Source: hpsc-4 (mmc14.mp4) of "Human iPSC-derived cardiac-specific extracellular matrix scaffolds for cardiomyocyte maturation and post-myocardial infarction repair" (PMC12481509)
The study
The authors grow aligned sheets of fibroblasts on finely grooved PDMS, remove the cells, and use the remaining extracellular matrix (ECM) as a scaffold for cardiomyocytes differentiated from human induced pluripotent stem cells (hiPSC-CMs). They compare ECM from hiPSC-derived cardiac fibroblasts, primary adult cardiac fibroblasts and dermal fibroblasts with collagen-I-coated cover glass.

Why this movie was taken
It is one of a set of videos of hiPSC-CMs on each substrate after 7 days of culture, used to assess contractile function by tracking image deformation. From its label and place in the file order, this is the fourth video of the hiPSC-cardiac-fibroblast ECM group; the caption gives only "hpsc-4". It is a single panel that looks like transmitted light, with no evident fluorescent marker. The first frame is much darker than the last. Frame interval and scale are not given for this file; the analysed videos had about 400 images of 704 × 532 µm, but this file's shape differs. The round and dark objects are not identified.

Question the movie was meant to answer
What movement, if any, do the cells on this matrix show, and what are its rate, size, direction and uniformity across the field?

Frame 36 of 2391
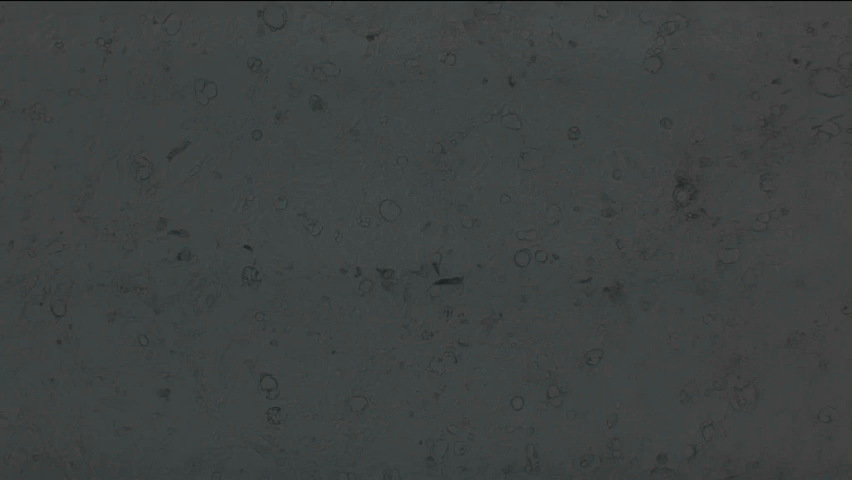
The system is a layer of hiPSC-derived cardiomyocytes, probably seven days on decellularised matrix that hiPSC-cardiac fibroblasts laid down along fine grooves. In cardiomyocytes generally, an action potential opens L-type calcium channels, the entering calcium releases more from the sarcoplasmic reticulum, and myosin pulls on actin until SERCA and the sodium-calcium exchanger clear the calcium and the cell relaxes. Immature hiPSC-derived cells often fire spontaneously, and gap junctions can spread the beat so that a connected sheet contracts together. Integrins transmit that force to the matrix, whose aligned fibres may orient the myofibrils and so the direction of shortening. The movie tests this mechanical output: whether the layer beats, how fast and how far, along which axis, and whether all regions move together.

A single frame cannot show whether the cells are contracting or resting. Faint texture between the sharper objects fits a thin, spread cell layer, but cell borders, striations and a clear common alignment are not resolved in this dim transmitted-light view. The scattered ring-like outlines could be rounded or dying cells, vacuoles or blebs, and the compact dark bodies may be dead-cell remnants or clumps. Those attached to the layer will serve as natural markers of its deformation.

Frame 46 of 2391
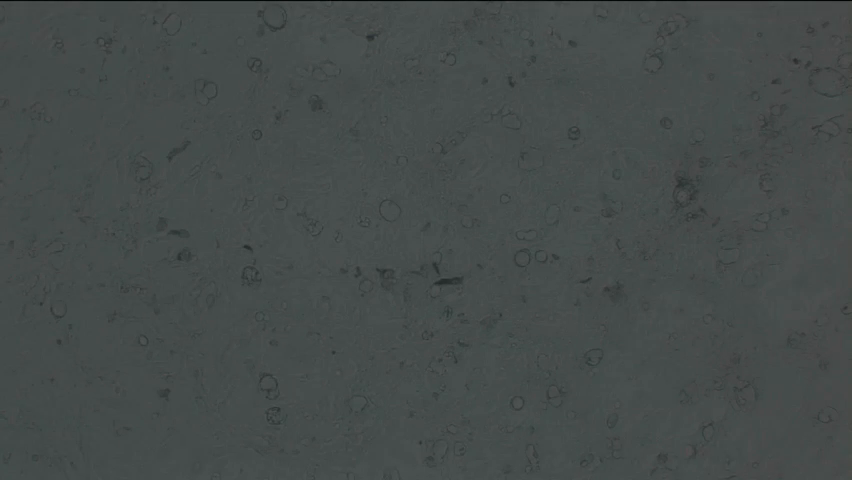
Parts of the cell layer begin to move between these two moments, though by very little. On the left, a round body with a short tail shifts by about 3% of its own width, and a wide oval body near the opposite edge shifts by less. The paired rounded bodies move less still, and the dark spindle-shaped body and the dark-rimmed cluster stay almost in place. Displacement that differs between parts of one field fits local pulling or release by cells, because stage drift would carry everything together.

One step cannot show whether these cells are starting to contract or beginning to relax. A reversal or a return to a stable position would settle that. The large dark objects that catch the eye move least here, so they are poor gauges of whether the cardiomyocytes are active.

The overall brightening comes from lighting or a video fade-in, not from cells thinning or changing shape. It brings out slightly more of the fine texture between the bodies, including a few thin oblique lines, which may be cell edges or matrix fibres but do not establish alignment across the sheet.

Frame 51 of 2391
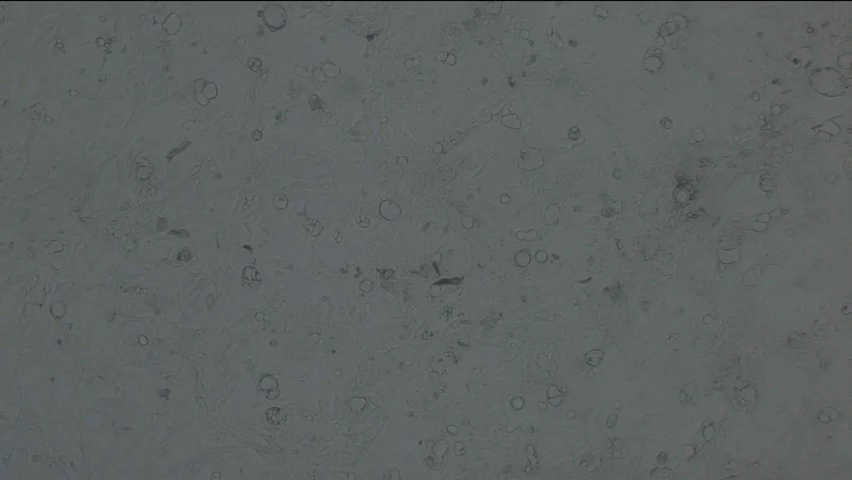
The cardiomyocyte layer relaxes, and this is the main event of the interval. In about four frames the tailed round body slides a further 4% of its own width. The large round ring, the septum-crossed body, the three-lobed body and the thin cells between them also move, each in its own direction. The movement is tiny, but it occurs across the field at nearly the same time, as expected if many cells release tension together. In such cells generally, SERCA and the sodium-calcium exchanger clear calcium, cross-bridges detach, and the stretched matrix and neighbouring cells recoil. Different directions at different sites mean that this is deformation of the layer and not a shift of the dish.

The construction of the layer also becomes clearer. Fine curved outlines and streaks between the rounded bodies fit thin, spread, adherent cells, perhaps with matrix fibres among them. They appear as the image brightens and sharpens, so the cells did not spread in this interval. Neighbouring streaks run roughly parallel in patches, with differences between patches.

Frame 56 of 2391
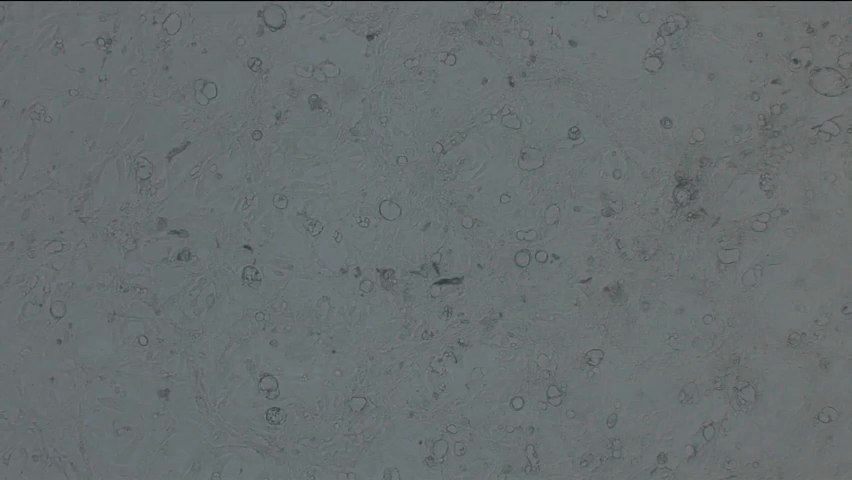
The cardiomyocyte layer is finishing its relaxation. Most of the return is already over, and what remains is a small, slowing creep on the left, where the tailed body settles by about another 1% of its width. In the right half, the dark-rimmed cluster and the large oval body near the edge scarcely move. A fast release followed by a slow approach to rest fits elastic recoil of matrix and cells once most cross-bridges have detached.

The layer's organisation is easier to judge. Fine streaks, probably the edges of spread cells or matrix fibres, sweep obliquely and curve in the lower left but run more steeply in the upper centre, so orientation varies between patches. Beside the cluster, a smooth patch with a curved border interrupts the texture; it could be a cell-poor gap or a very thin cell. If it is a gap, it could locally interrupt mechanical and electrical coupling. The brightening is optical.

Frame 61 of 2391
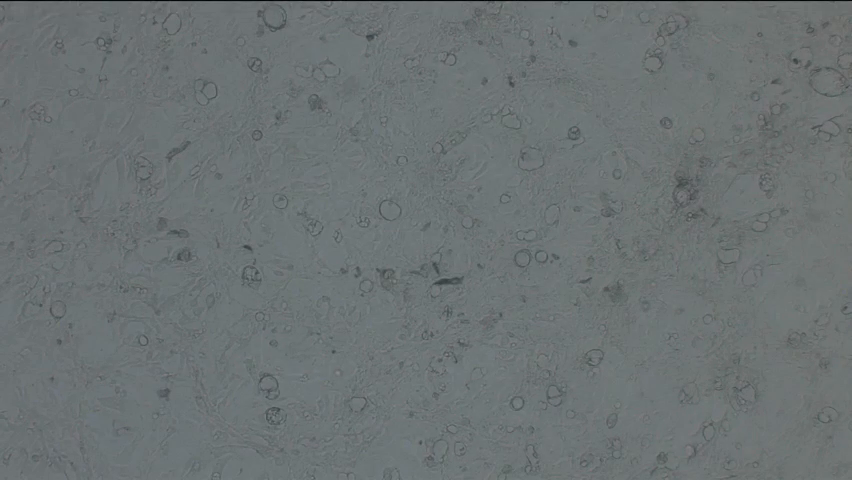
The cardiomyocyte layer is at rest. In the left part of the field, the round body with a short tapered tail, the small oval ring and the larger body divided by internal partitions hold their positions, and the fine streaks between them neither bunch nor relax. After the release just seen, this stillness is best read as the diastolic pause, with cytosolic calcium low and few cross-bridges attached.

The tail suggests that this round body is tethered to the layer, which would explain why it followed the earlier movement so clearly. The partitioned body fits a vacuolated, perhaps dying cell or a small clump better than a simple bubble, but its identity is unproven. Below it, streaks meet in a branching, Y-like pattern, consistent with cells or matrix strands joining at angles. That adds to the evidence against one uniform alignment here. The slight gain in contrast is optical, not cell spreading.

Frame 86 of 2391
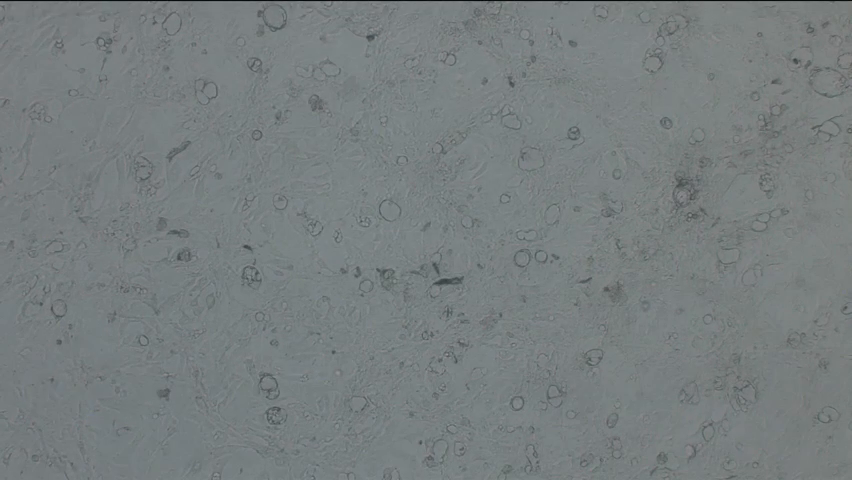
The cardiomyocyte layer rests for the first half of this interval and then contracts. Nothing shifts until about frame 73, the first movement appears near frame 77, and by frame 85 the layer is fully shortened, so the upstroke takes about ten frames. The tailed round body is pulled by about 7% of its own width towards the interior of the field. The thin cells in the left-centre move in nearly the opposite vertical direction. The septum-crossed body, the three-lobed body and the large oval body near the edge also move, each along its own line. The dark spindle-shaped body and the dark-rimmed cluster hardly shift.

The distant sites start within a few frames of each other. That fits one action potential spreading through gap junctions, although a shared mechanical pull between neighbours could add to it. The differing directions suggest many local contracting groups pulling on a common layer and not one axis of shortening. Each displacement is so small that the eye easily misses it. The late brightening is from lighting or exposure.

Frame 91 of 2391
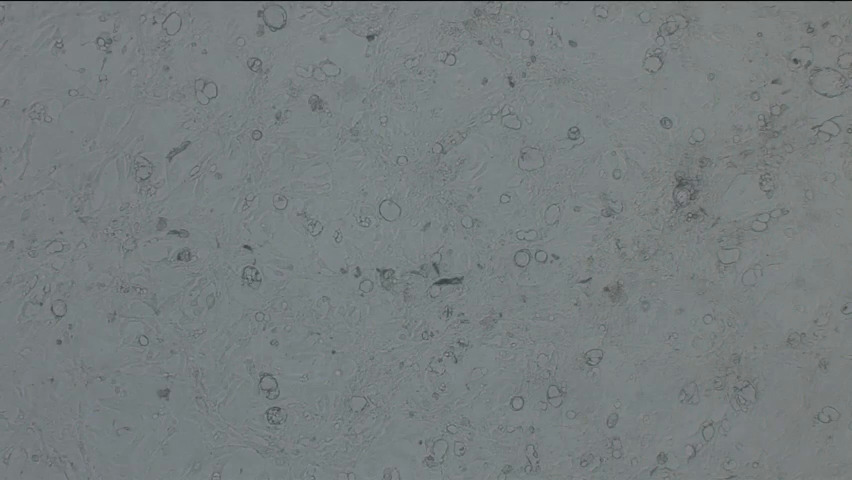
The cardiomyocyte layer is held in its shortened state, close to the end of the contraction. The tailed body, the thin left-centre cells and the septum-crossed body remain displaced from their rest positions by the same amount for at least the first four frames, so active shortening has stopped and the cross-bridges are now holding the deformation. In the right-centre of the field, the paired rings are also still pulled to one side, while the dark-rimmed cluster stays close to its resting place.

The still picture therefore does not mean that the cells are idle: stillness near the peak of a contraction and stillness between beats look the same in single views. The difference is only visible against the earlier rest positions. A plateau of this kind is expected while calcium stays high enough to keep actin-bound myosin attached.

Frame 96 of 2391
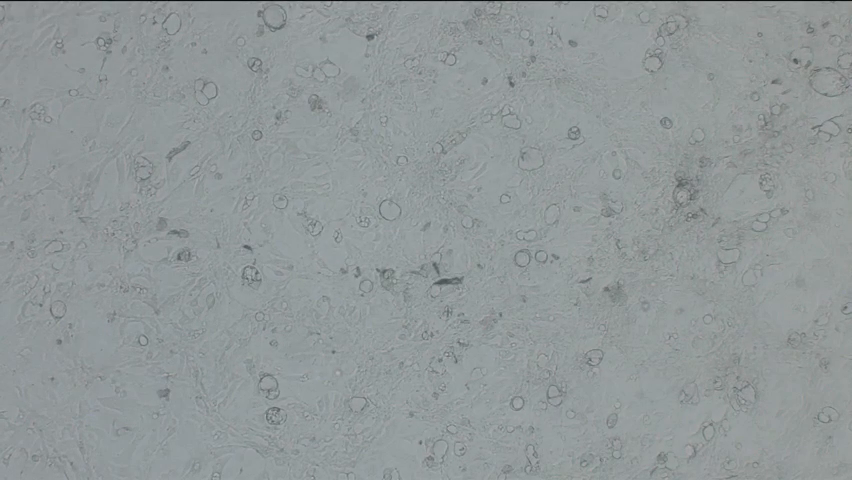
The cardiomyocyte layer lets go. Across the field the bodies slide back towards the places they held before the beat, and by frame 97 almost all of the displacement is gone. In the lower right, the wide oval body and the crumpled, folded body both return, each along its own direction. On the left the tailed body travels most of its excursion in about four frames. The movement out and the movement back now form one complete twitch, which establishes that this layer beats.

The dark-rimmed cluster and the short chain of rounded bodies beside it take little part. Much of this part of the layer looks smooth, with few streaks, so it may hold few contractile cells or very thin ones. In such cells generally, relaxation reflects calcium removal followed by elastic recoil. The brightening across the field is a lighting or exposure change.

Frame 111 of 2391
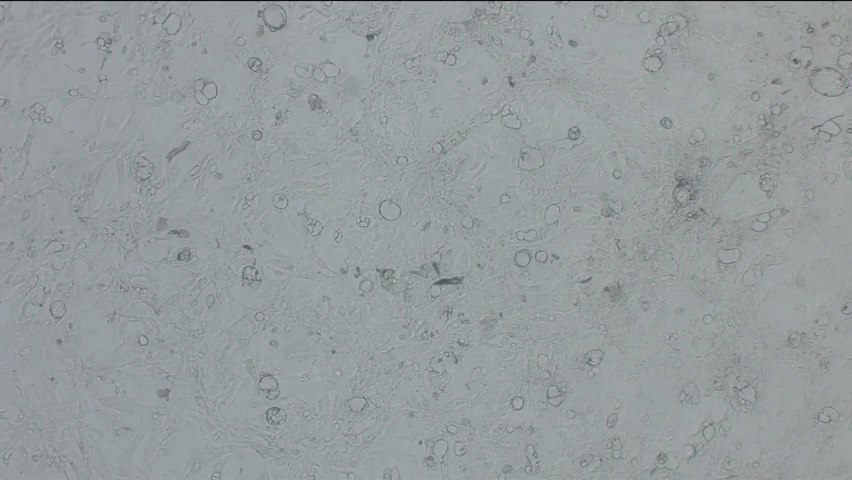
The cardiomyocyte layer completes the slow tail of its relaxation and comes to rest. The paired rings and the septum-crossed body creep the last small distance, about a tenth of a ring width or less, and then stop. Fast release followed by slow settling matches the end of the previous beat, so this asymmetry seems to be a property of the layer.

Around the dark-rimmed cluster, granular, matted texture suggests densely packed cells, matrix or debris, yet this region moved very little during the beat. Its material may be passive, firmly anchored, or balanced between pulls from opposite sides. The smooth patch beside it also kept its curved border; if it is a cell-poor gap, the cells along that edge are not pulling strongly. The fine grain sharpens partway through, which is an image-quality change.

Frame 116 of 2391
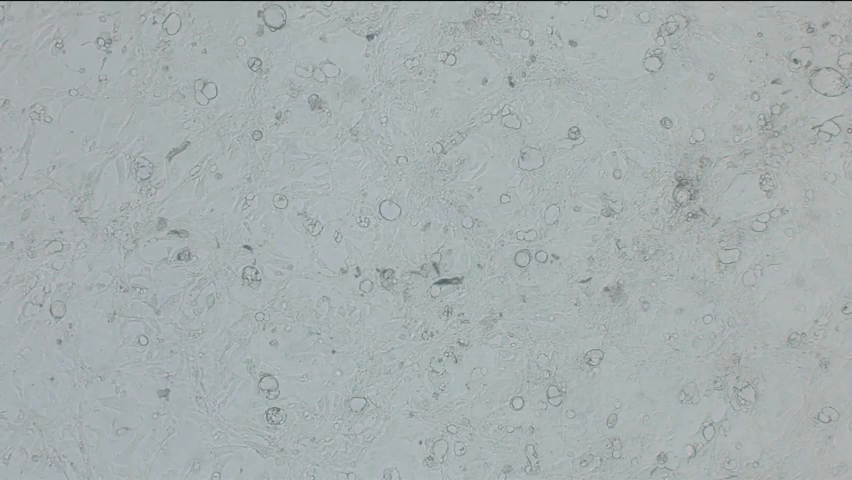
The cardiomyocyte layer is at rest between beats. In the left part of the field, the spindle-shaped dark body, the three-lobed body above it and the partitioned body beside it keep their spacing, and the broad oblique streaks around them neither shorten nor bend. After a full contraction and relaxation, this is the diastolic pause, when calcium is low and the next spontaneous depolarisation is probably building.

A thin, nearly straight strand runs obliquely to a small, elongated oval body. It is probably a spindle-shaped cell with a long process, or a matrix fibre under tension. The strand and the broad streaks near it share roughly one oblique direction, so alignment may persist locally even though it varies across the sheet. The gain in brightness is optical.

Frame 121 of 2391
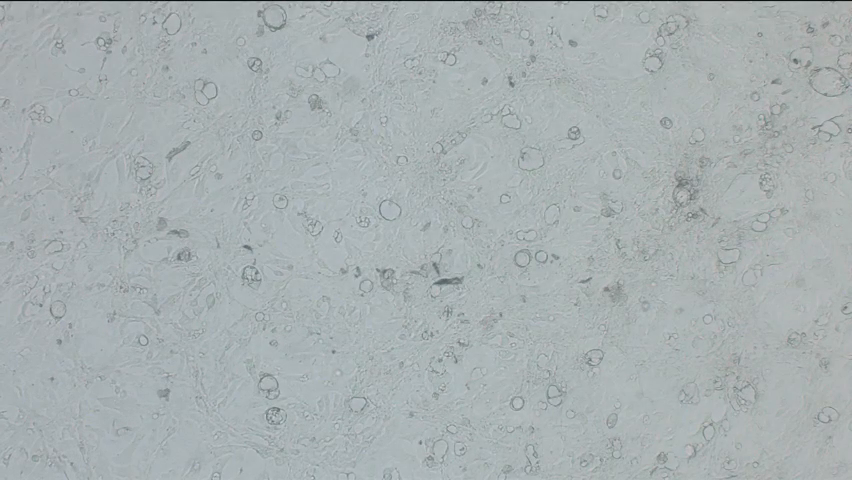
The cardiomyocyte layer remains at rest. On the left, the tailed body, the spindle-shaped dark body and the three-lobed body keep their spacing, and the oblique strand keeps its angle and length. The rest has now lasted about ten frames since the slow settling ended, and the layer has returned to where it lay before the last contraction, so that beat left no lasting shortening.

A thin-walled, smooth oval area lies beside the dark granular clump, perhaps a very thin spread cell, a large vacuole or a small gap in the layer. Its outline holds at rest; because its border is delicate, it should show the pull of attached neighbours when they next contract. The slight differences in fine texture are image quality and not cell remodelling.

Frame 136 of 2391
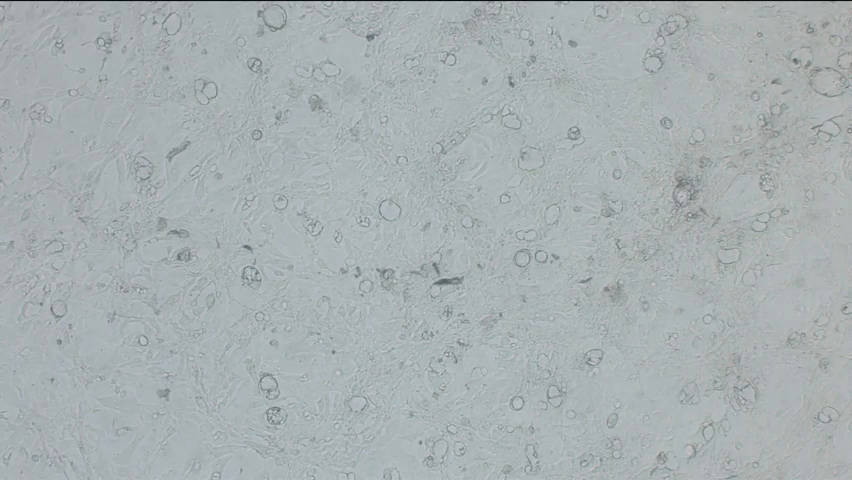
The cardiomyocyte layer beats again. Movement begins near frame 125, reaches its peak around frame 133 and is already easing by the end of the interval, about 44 frames after the previous upstroke. The tailed body repeats its pull towards the interior of the field, and the septum-crossed body and the paired rings repeat theirs, each in the same direction as before. Repeating the same local pattern suggests that fixed groups of cells generate the motion, each attached in the same way from beat to beat.

In the centre of the field, the large round body is drawn by a fraction of its width, but the spindle-shaped dark body barely moves. Just below it, fine lines run together as an oblique band, probably elongated cells or matrix fibres sharing a local axis, and this band also shifts very little. Visible order therefore does not predict where shortening is greatest. The band may be passive, stiffly anchored, or held between balanced pulls.

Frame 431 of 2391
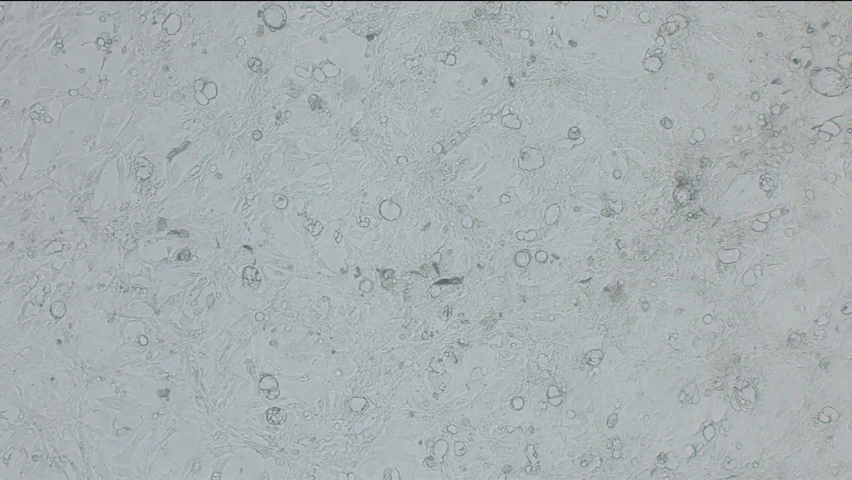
The cardiomyocyte layer beats six more times in this stretch, with upstrokes near frames 177, 225, 273, 317, 369 and 409, and ends it almost relaxed. The beats come 40 to 52 frames apart, so the rhythm is steady with modest variation, as expected from spontaneous pacemaking in immature hiPSC-cardiomyocytes. If recording is near 30 frames per second, which is unconfirmed, this is about 40 beats a minute.

Each contraction rises quickly, stays near its peak briefly and then releases, first fast and then slowly. The distances are small. The tailed body moves by about 6% of its own width, and most other sites by much less. On the left, the paired-lobed body hardly shifts, while the partitioned body just below it swings clearly each time, so neighbouring parts of the layer carry different loads. The layer returns to nearly the same resting place after every beat, with no lasting shortening, spreading or detachment.

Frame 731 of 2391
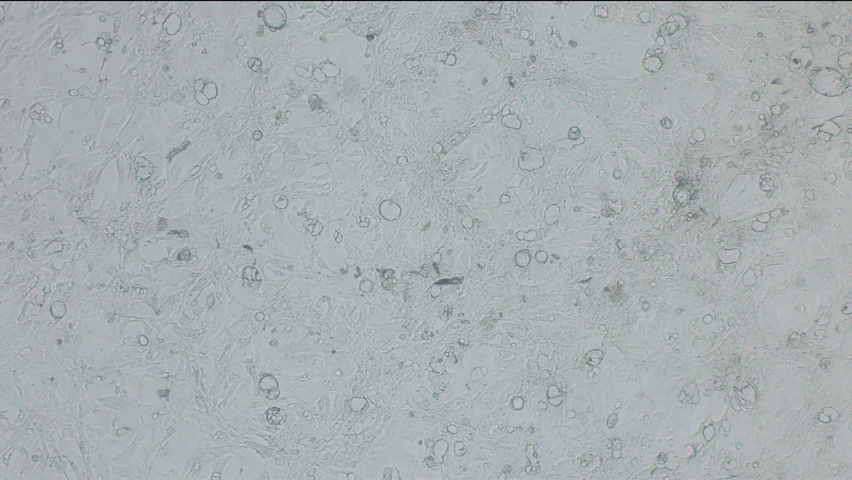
The cardiomyocyte layer keeps its rhythm, completing six beats with upstrokes about 36 to 48 frames apart, and another contraction starts at about the end of the interval. The same sites move in the same directions each time.

The left-centre cells show what the shortening does locally. At each beat a strip of thin, elongated cells is drawn towards the partitioned body, narrowing the space between them by about half a percent, while the space on the other side, towards the three-lobed body, widens by about the same proportion. One group of cells therefore stretches its neighbours as it shortens. This is how contraction in a continuous layer should behave when the pull is uneven: the more active cells shorten and the less active, softer or passive parts are extended. It also explains why motion is not along one shared axis. Whether the extended parts are non-myocytes or weak cardiomyocytes cannot be told without a marker.

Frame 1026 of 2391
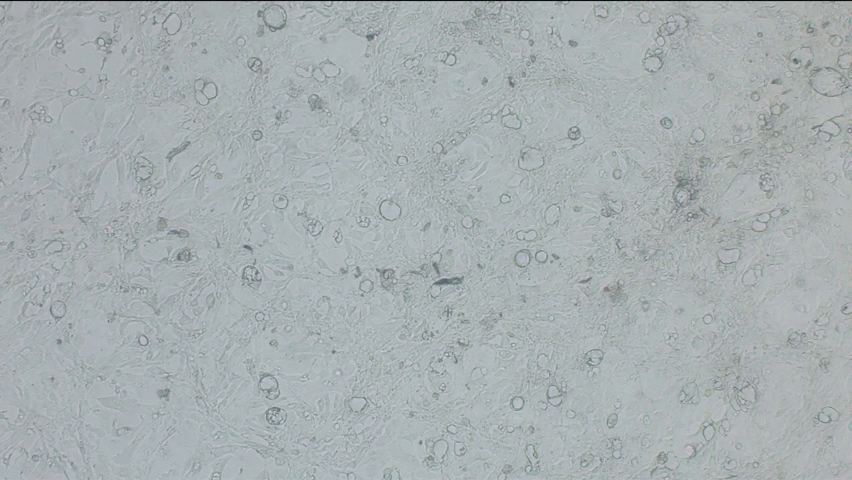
The cardiomyocyte layer continues to beat, with seven upstrokes between frames 733 and 993, and it is relaxed at the end. None of the expected beats drops out, and the mean spacing stays close to 45 frames, so the pacemaking that drives the layer is stable over this period.

On the left, the partitioned body, the border of the smooth oval area and the thin cells beside them are displaced at each contraction and return. The border shifts by only a few percent of the oval's width, as a delicate edge attached to contracting neighbours might. The spindle-shaped dark body in mid-field shifts by almost nothing, which suggests firm anchorage to the substrate or a resting place where opposing pulls cancel.

Because the layer comes back to the same position, there is no sign of progressive tearing or loss of attachment. The interval is probably too short for spreading or migration to show.

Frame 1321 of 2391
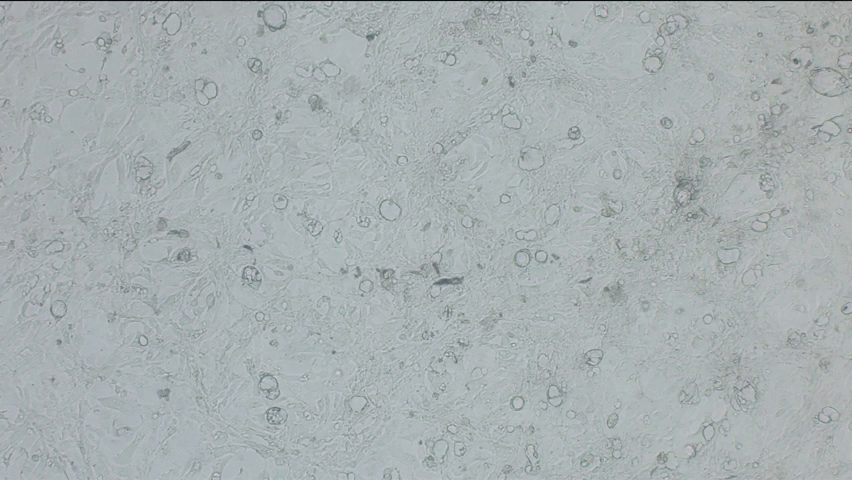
The cardiomyocyte layer makes seven more beats, with upstrokes near frames 1041, 1089, 1129, 1177, 1225, 1269 and 1309, and the last one is only partly relaxed when the interval ends. Regular beating of the whole field at one rhythm argues that the cells are electrically coupled, probably through gap junctions, because unconnected cells would usually fire at different rates.

The size of the movement is uneven. Patches on the left move most, while the dark-rimmed cluster and much of the smooth region on the right move little. Some flat, elongated cells may be non-myocytes, which hiPSC-cardiomyocyte cultures often contain; they could be dragged by their neighbours without contracting themselves. Dead or empty bodies lying on the layer could be carried in the same way, so displacement marks where the layer deforms, and not which cell produces the force.

